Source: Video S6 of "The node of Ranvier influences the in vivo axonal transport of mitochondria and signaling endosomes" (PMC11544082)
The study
The authors expose the sciatic nerve of live, anaesthetised mice and use confocal time-lapse microscopy to follow two kinds of organelle along single axons, in and around the node of Ranvier, a short unmyelinated stretch between longer internodes.

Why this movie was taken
It is part of the description of the paths organelles take near a node. It shows one sciatic nerve axon of a Mito.CFP mouse. Top panel: mitochondria (Mito.CFP, shown cyan/blue). Middle: signaling endosomes (magenta), labelled with a fluorescent tetanus toxin fragment (HcT-555) injected into a leg muscle and taken up at axon endings; these are carried towards the cell body. Bottom: overlay. Green arrows are added by the authors and are not signal. The muscle injected and the left-right orientation are not stated for this movie; elsewhere in the paper, left to right is away from the cell body. Frames 1.64 s apart, 3 min 11 s in total, played at 8 frames per second. Scale bar 10 µm.

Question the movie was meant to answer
What paths do individual signaling endosomes take near a node, and how do these relate to the mitochondria there?

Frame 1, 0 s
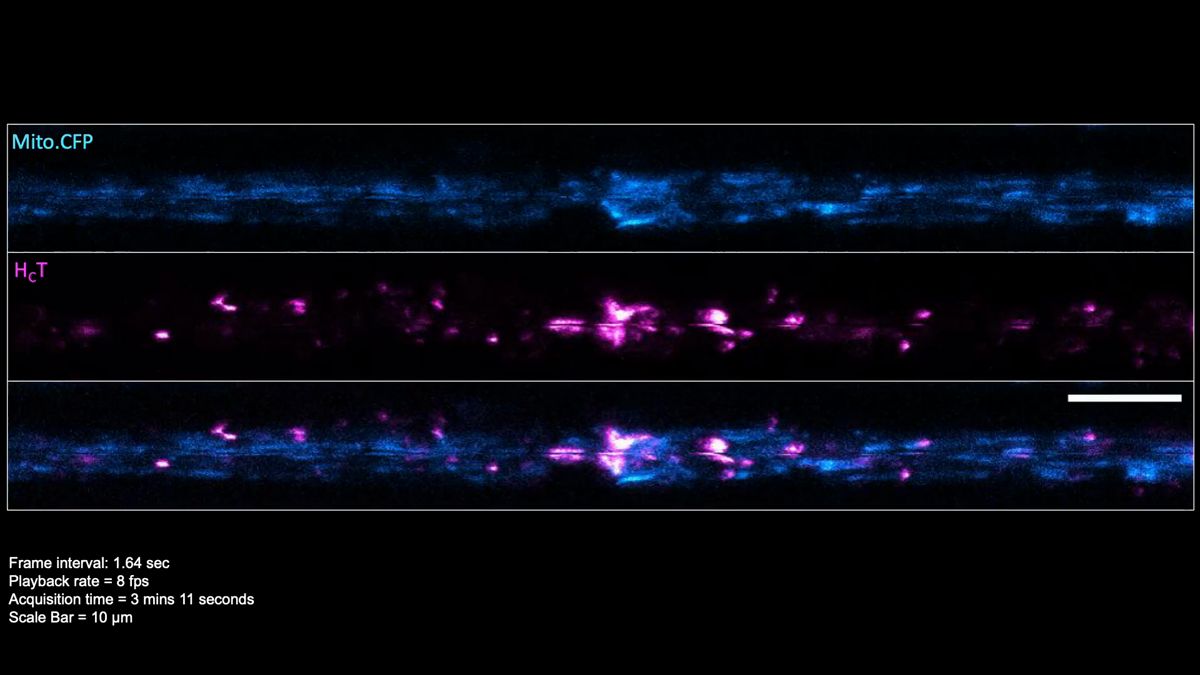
This living axon is a two-way transport line that has to squeeze its cargo through a node of Ranvier. Myelin wraps the thick internodes, while the short bare node regenerates the action potential and is much thinner. From other work, dynein hauls signaling endosomes along microtubules toward the cell body, carrying neurotrophin receptors and their survival signals from the muscle. HcT enters this same pathway at the nerve terminals. Kinesins and dynein move mitochondria both ways, but many stay parked, supplying ATP and buffering calcium. The movie will test which routes single endosomes take through this bottleneck and past the mitochondria.

The node is probably the central stretch where the Mito.CFP signal thins, although no nodal marker confirms it. Mitochondria fill the internodes as lengthwise strands and are densest on one flank of the constriction. HcT-positive endosomes concentrate there too, with an elongated group inside the narrow part and scattered puncta along both internodes. Straight scan streaks cross the brightest groups, so that elongation need not mean a file. If this movie follows the paper's usual orientation, the crowded flank is distal, where endosomes arrive from the muscle, so they may be queuing before the constriction. A single frame cannot separate paused cargo from moving cargo, and overlap with mitochondria does not show contact.

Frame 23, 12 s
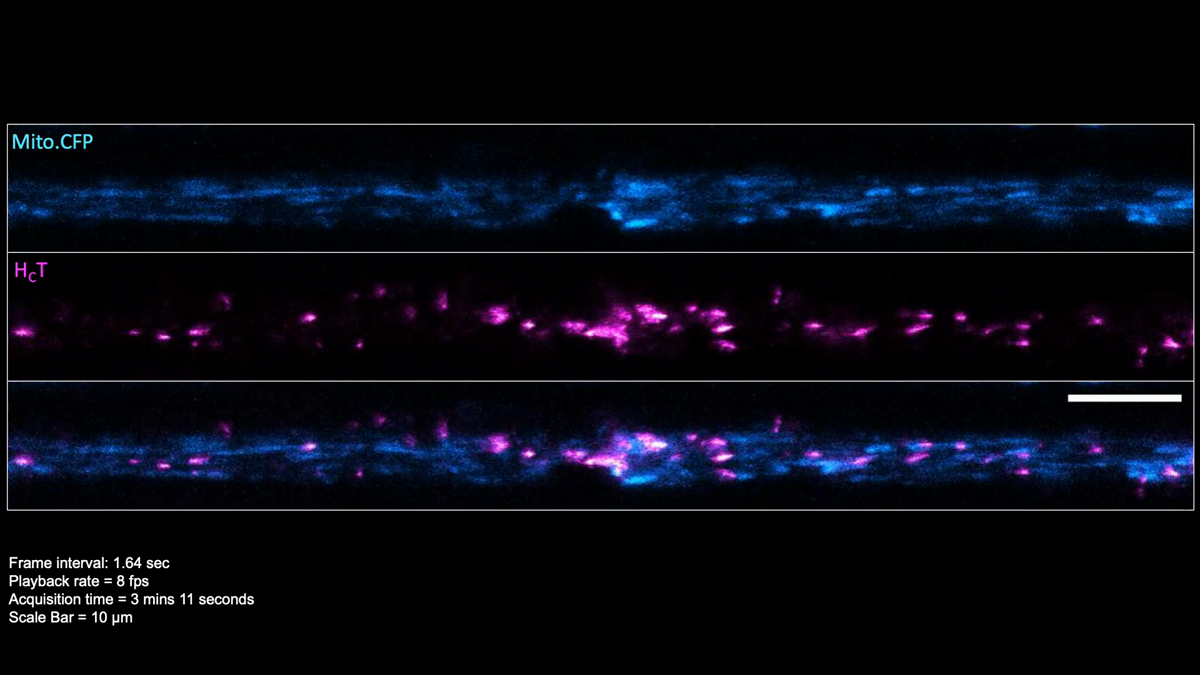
The axon is hauling signaling endosomes through the constriction while nearly all its mitochondria stay parked. One bright HcT group leaves the narrow stretch and covers roughly 30 µm of internode by 12 s, averaging about 2.7 µm/s with steps from 2 to 4 µm/s. That fits dynein-driven transport and the 2.5 µm/s mean reported for HcT endosomes in mouse sciatic nerve (PMC10243821). Because HcT travels mainly toward the soma, this run supports the crowded flank being distal.

The crowd just distal to the constriction keeps rearranging, and by 12 s more endosomes lie beyond the narrow part. It therefore behaves more like a leaky queue than a block, probably because tracks converge there or endosomes wait for a free path. Other puncta barely move, including one in the proximal internode that holds its place throughout, so mobile and paused cargo coexist. Most Mito.CFP strands keep their pattern, so endosomes evidently run past parked mitochondria without visibly displacing them. A mitochondrion in the distal internode does move, toward the soma at about 0.8 µm/s, several times slower than the endosomes.

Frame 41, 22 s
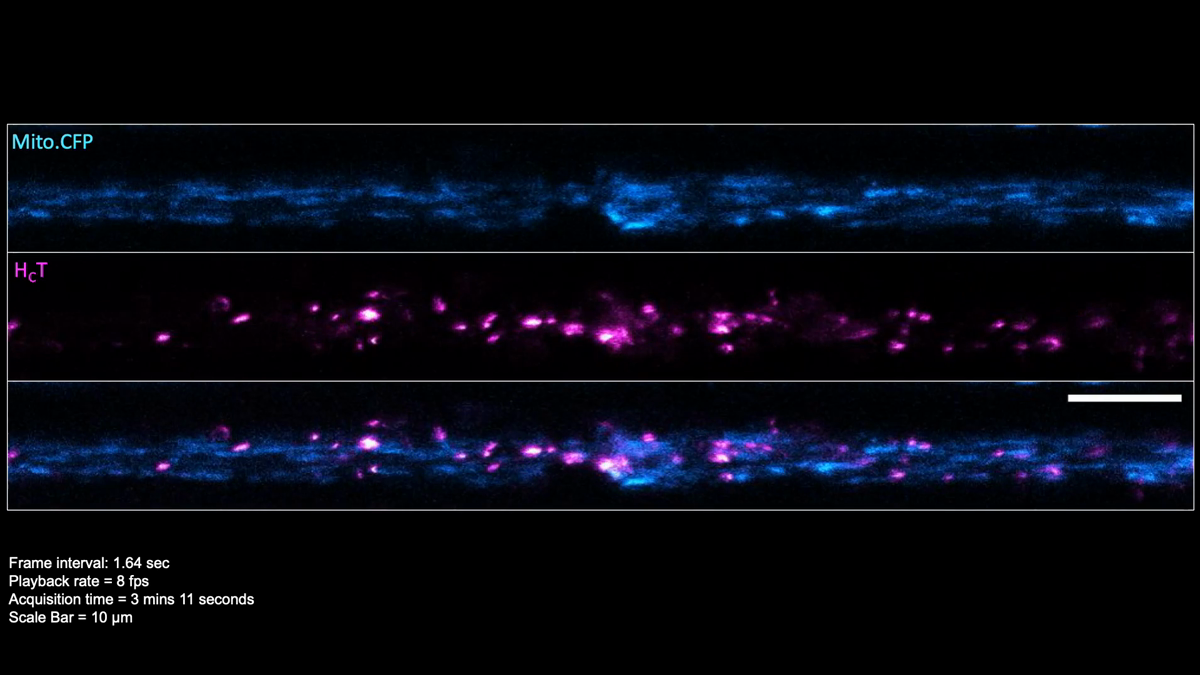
Endosomes are leaving the crowd in stop-and-go steps, then fanning out across the proximal internode at different speeds. One bright HcT carrier darts out of the constriction between 14 and 15 s at nearly 3 µm/s. Signal then lingers just proximal to the narrow part through 22 s, which suggests it stalled there, although successive carriers could be stopping at the same spot. The large HcT group there at 12 s barely moves at first, then runs about 11 µm toward the presumed soma, reaching roughly 2 µm/s. A smaller endosome peels off along the axon's edge and is faster, while another trails at about 1 µm/s.

Endosomes therefore seem to share a narrow corridor through the constriction and spread onto separate tracks where the axon widens, with pausing on both flanks. Bursts and stalls would fit dyneins engaging intermittently, or local obstruction. Mitochondria around the node stay parked. The one moving toward the soma is still over 20 µm distal to the mouth, and another in the proximal internode probably runs the opposite way at about 1 µm/s, so neither is close enough to trigger these departures.

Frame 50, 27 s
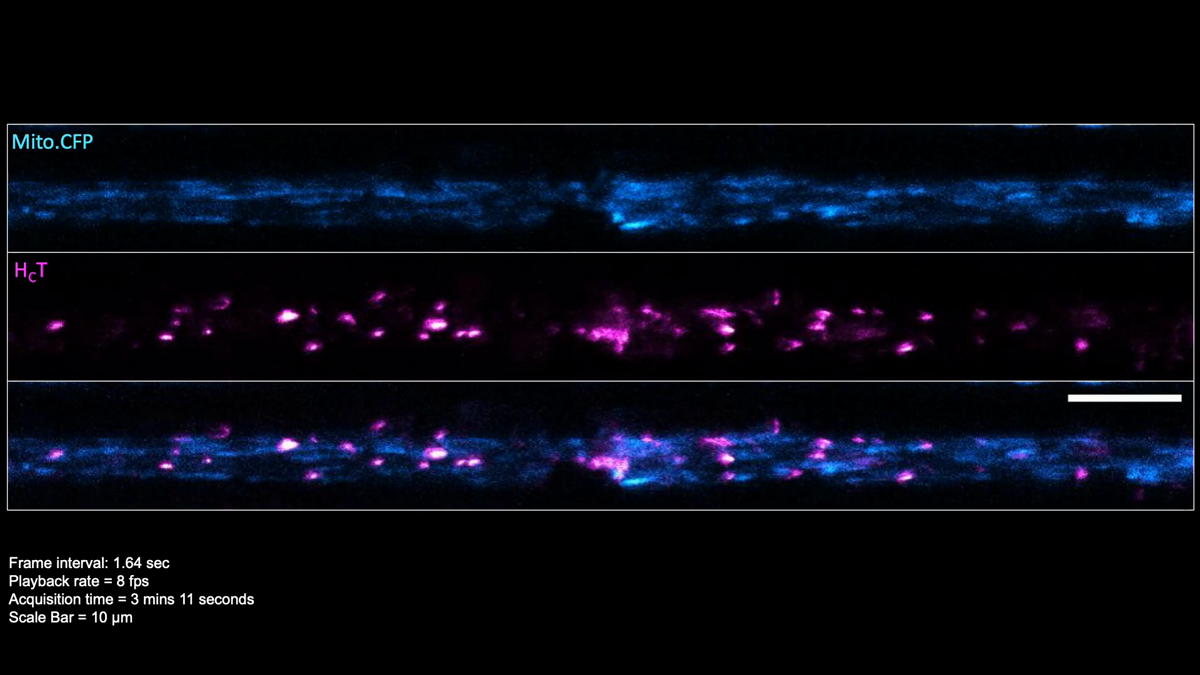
Endosomes waiting just proximal to the constriction now leave together, so cargo seems to clear the node in batches rather than as a steady stream. The bright HcT group there creeps about 1 µm at first, then runs at up to nearly 3 µm/s while smaller endosomes close in behind and travel with it, leaving almost no HcT signal at the proximal exit by 27 s. The distal crowd persists and refills the gap only faintly, so its exit is probably limited by track access or motor engagement.

Transport is faster away from the node: one carrier approaches through the distal internode at about 2.7 µm/s. In the proximal internode, another seems to overtake the endosome still parked there, probably on a neighbouring track. The large group ahead alternates runs near 2 µm/s with a near-stall, even amid mitochondria that hold still, so intermittent dynein engagement remains plausible and pausing is not confined to the node.

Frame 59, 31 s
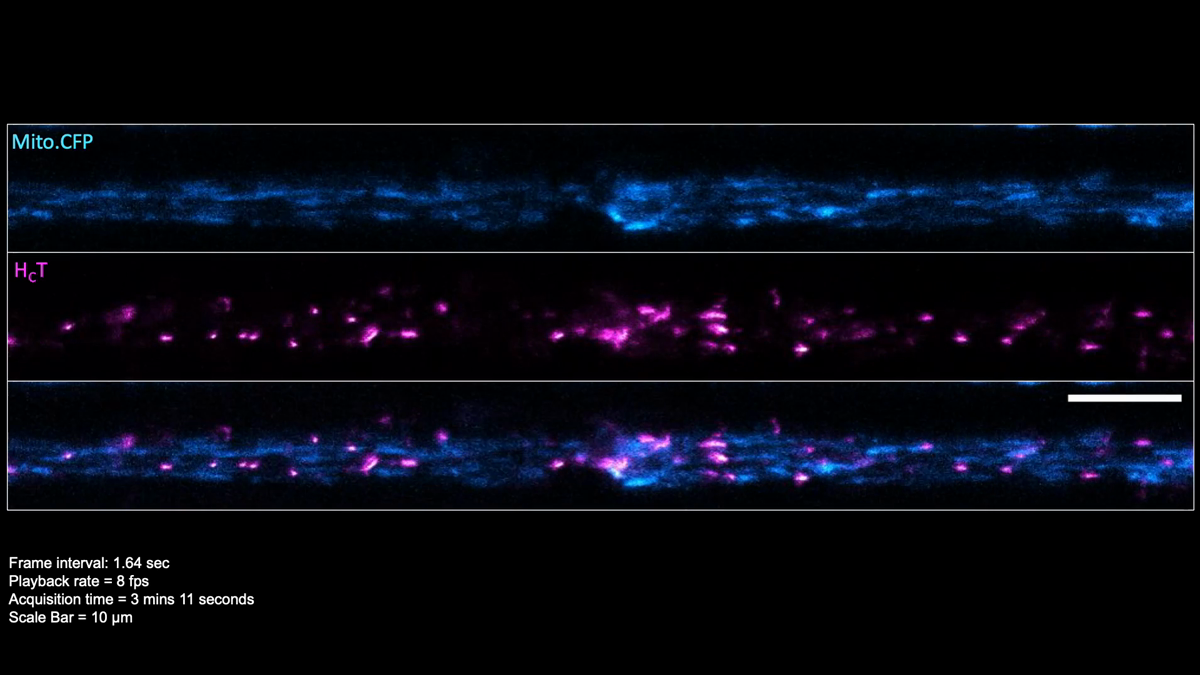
The batch that cleared the node together is breaking up, so its endosomes were travelling alongside one another rather than as a fixed unit. The leading HcT group now runs steadily toward the presumed soma at about 3 µm/s with no stall, dimming and blurring as it goes, probably because its members separate or leave the focal plane. The group behind manages only about 1.5 µm/s, slows further, and spreads into an oblique streak with smaller endosomes around it. Members may be on neighbouring tracks with different dynein activity.

Parked endosomes in the same internode do not move while this traffic passes, and the mitochondrial pattern also holds. Distal to the constriction, a carrier approaches the crowd at roughly 2 µm/s, while endosomes abreast across the axon stay near one position. By 31 s a single endosome is edging from the crowd into the narrow part at about 1 µm/s, leaving the proximal exit still nearly empty. Supply therefore outpaces release here, which supports a bottleneck on the distal side.

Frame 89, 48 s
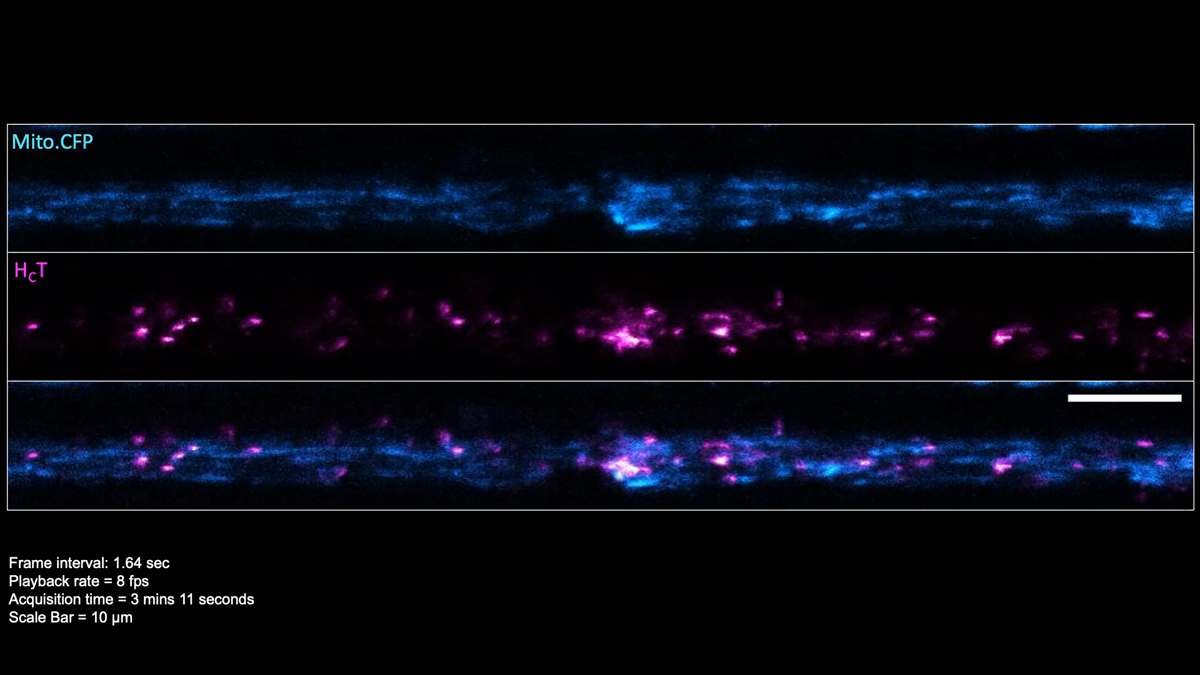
Endosomes are now pausing at two sites before the constriction, so the distal hold-up extends upstream of the crowd at its mouth. About 8 µm distal to that crowd, the endosomes lying abreast keep the same station, but their number and arrangement change. A bright HcT carrier runs in at roughly 1.5 µm/s between 34 and 37 s, and another approaches after 40 s. Some HcT signal then appears between this site and the crowd, which is brighter by 48 s, suggesting stepwise hand-on, although individual identities are uncertain at this sampling.

Release remains sparse: the endosome edging in at 31 s stalls until 33 s, then darts out at about 2.5–3 µm/s, and a later one enters slowly along the axon's edge. Beyond the node, the oblique group creeps at about 0.6 µm/s until 36 s, then runs near 2 µm/s toward the presumed soma and dims. Mito.CFP strands hold their pattern at both pause sites, while farther out in the distal internode a mitochondrion starts moving away from the soma after 40 s. Local mitochondria, shared track ends or weak dynein engagement could each cause the pausing; overlap alone cannot decide.

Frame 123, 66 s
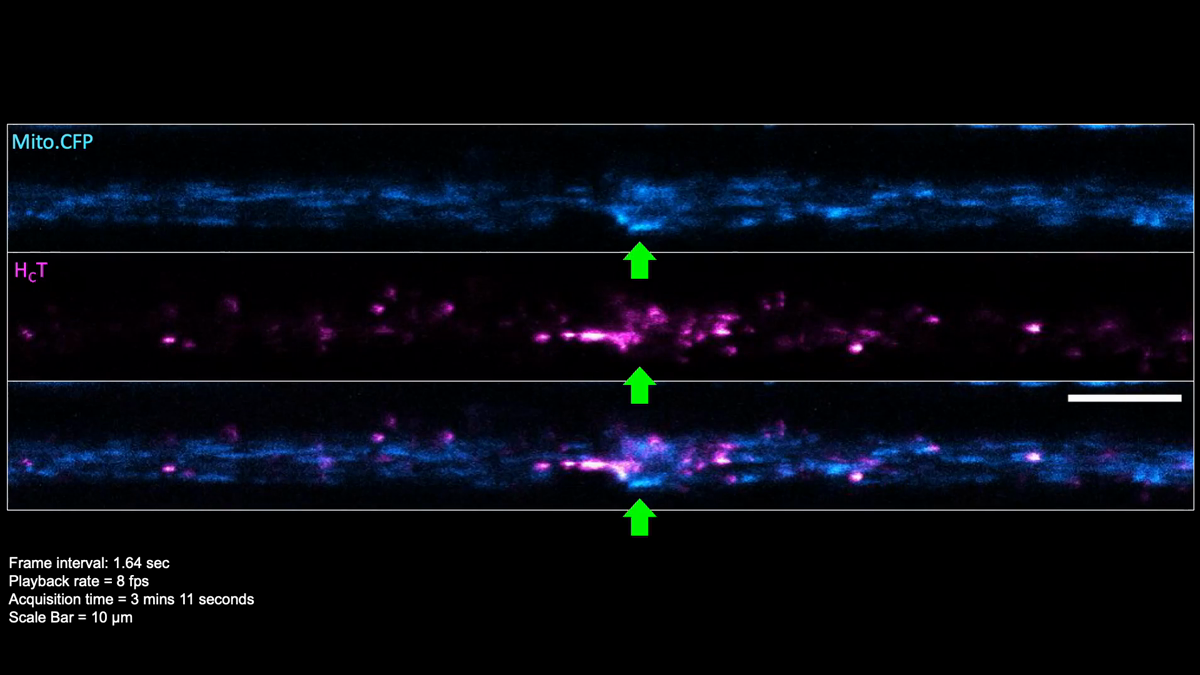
The endosomes held at the distal mouth are now being released into the constriction as a single file, which fits batch clearance after a build-up. HcT signal first compacts into a bright clump at the mouth through 57 s. From 60 s it draws out into a line, and by 66 s this reaches about 7 µm into the narrow part while the clump thins. Its front advances only about 0.4 µm/s, then 0.8 µm/s, well below internodal runs, so passage itself is probably slow here, perhaps because few tracks are shared.

The upstream pause site keeps its abreast endosomes. A carrier reaches it at about 2.5 µm/s and joins them by 59 s. The next one slows from 2.5 to about 1 µm/s between 57 and 62 s while still more than 20 µm out, so slowing can begin well before the mouth. The proximal internode has meanwhile largely emptied.

The authors' arrow marks dense mitochondria at the mouth, which keep their pattern during both build-up and release. A mitochondrion in the distal internode runs about 20 µm away from the soma at roughly 1 µm/s, against the endosome stream. It is moving away from the node, so it is unlikely to have opened the path.

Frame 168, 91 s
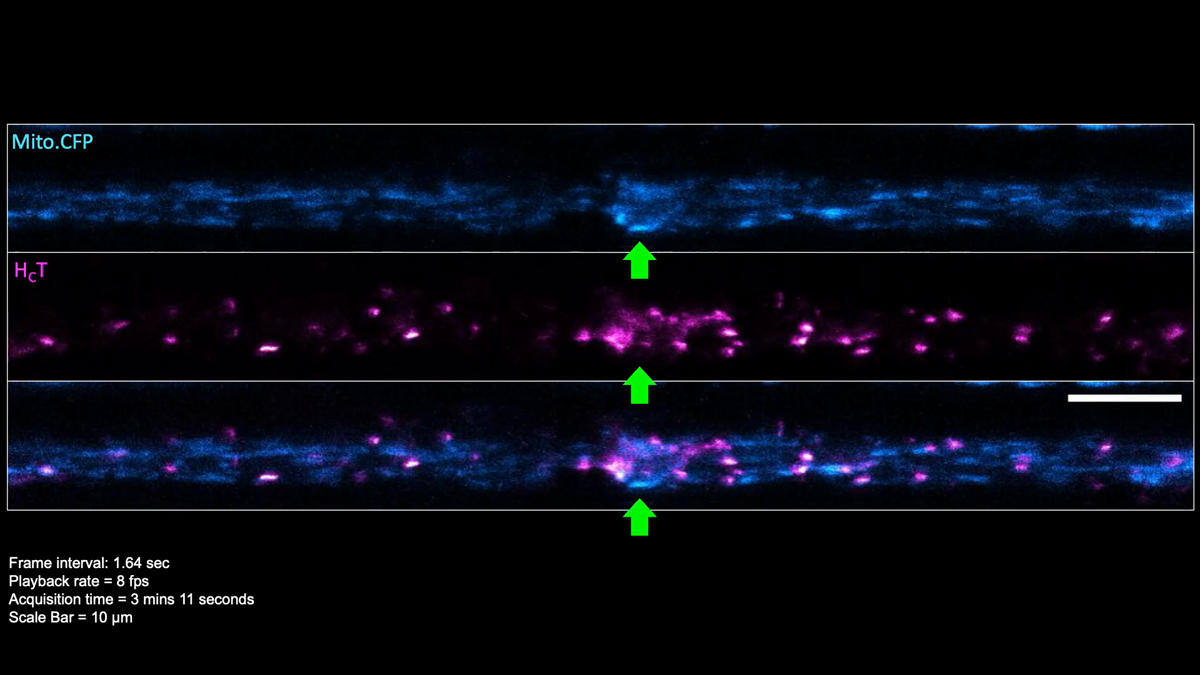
The batch drawn into the constriction did not pass straight through: most of it paused again at the proximal exit before dynein-driven transport resumed. One endosome runs ahead at over 2 µm/s by 69 s. The rest of the HcT file detaches from the mouth and, by 74 s, gathers into a bright clump about 5 µm beyond it. That clump hardly moves until about 82 s, then stretches obliquely and leaves as two parts by 87 s. They separate further in the proximal internode by 91 s, one at roughly 2 µm/s and the other at about 4 µm/s. A group stalled at this exit around 22–27 s too, so this looks like a recurrent pause site, perhaps where microtubule tracks diverge.

Another endosome signal persists between the exit and the mouth, while the distal crowd and upstream abreast group remain occupied. Release thus drained only part of the queue. Mitochondria near the node keep their pattern, and the clump stalled beside a mitochondria-poor stretch, so dense mitochondria are not necessary for pausing. In the distal internode another mitochondrion creeps away from the soma at about 0.3 µm/s, showing that slow outbound traffic continues alongside.

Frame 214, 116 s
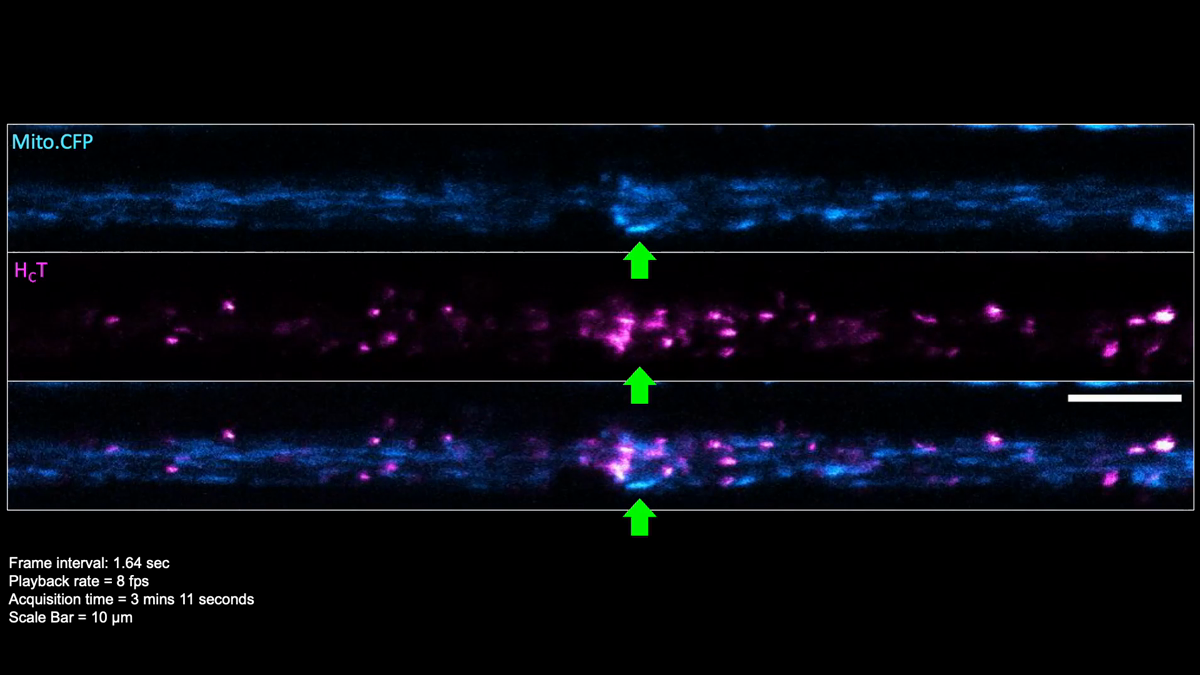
Mitochondria and endosomes are both crossing the proximal internode now, and a few endosomes move against the main stream. A mitochondrion about 4 µm long appears at the constriction's proximal exit near 98 s and runs toward the soma at about 0.9 µm/s. Others move in the opposite direction at 0.4–0.6 µm/s in both internodes. Before that, a small HcT endosome travels about 6–7 µm back toward the node between 90 and 98 s, at 0.7–1 µm/s. HcT endosomes moving away from the soma are known in this nerve (PMC7116510), so kinesin may have taken over.

Another small batch clears the constriction without a long stop at its exit, so pausing there is not obligatory. Endosomes string out from the mouth by 103 s, advance at about 0.9 µm/s to 107 s, then run at 2–3 µm/s. The crowd remains.

The two carriers released earlier behave differently. The leader slows to about 1 µm/s, then runs at over 3 µm/s. The follower nearly stops at 93–97 s, runs again, then shuttles back and forth within 3 µm from 100 to 108 s, as if opposing motors were competing. Distally, carriers keep arriving, two puncta stall together at 111–116 s, and bright cargo enters by 116 s.

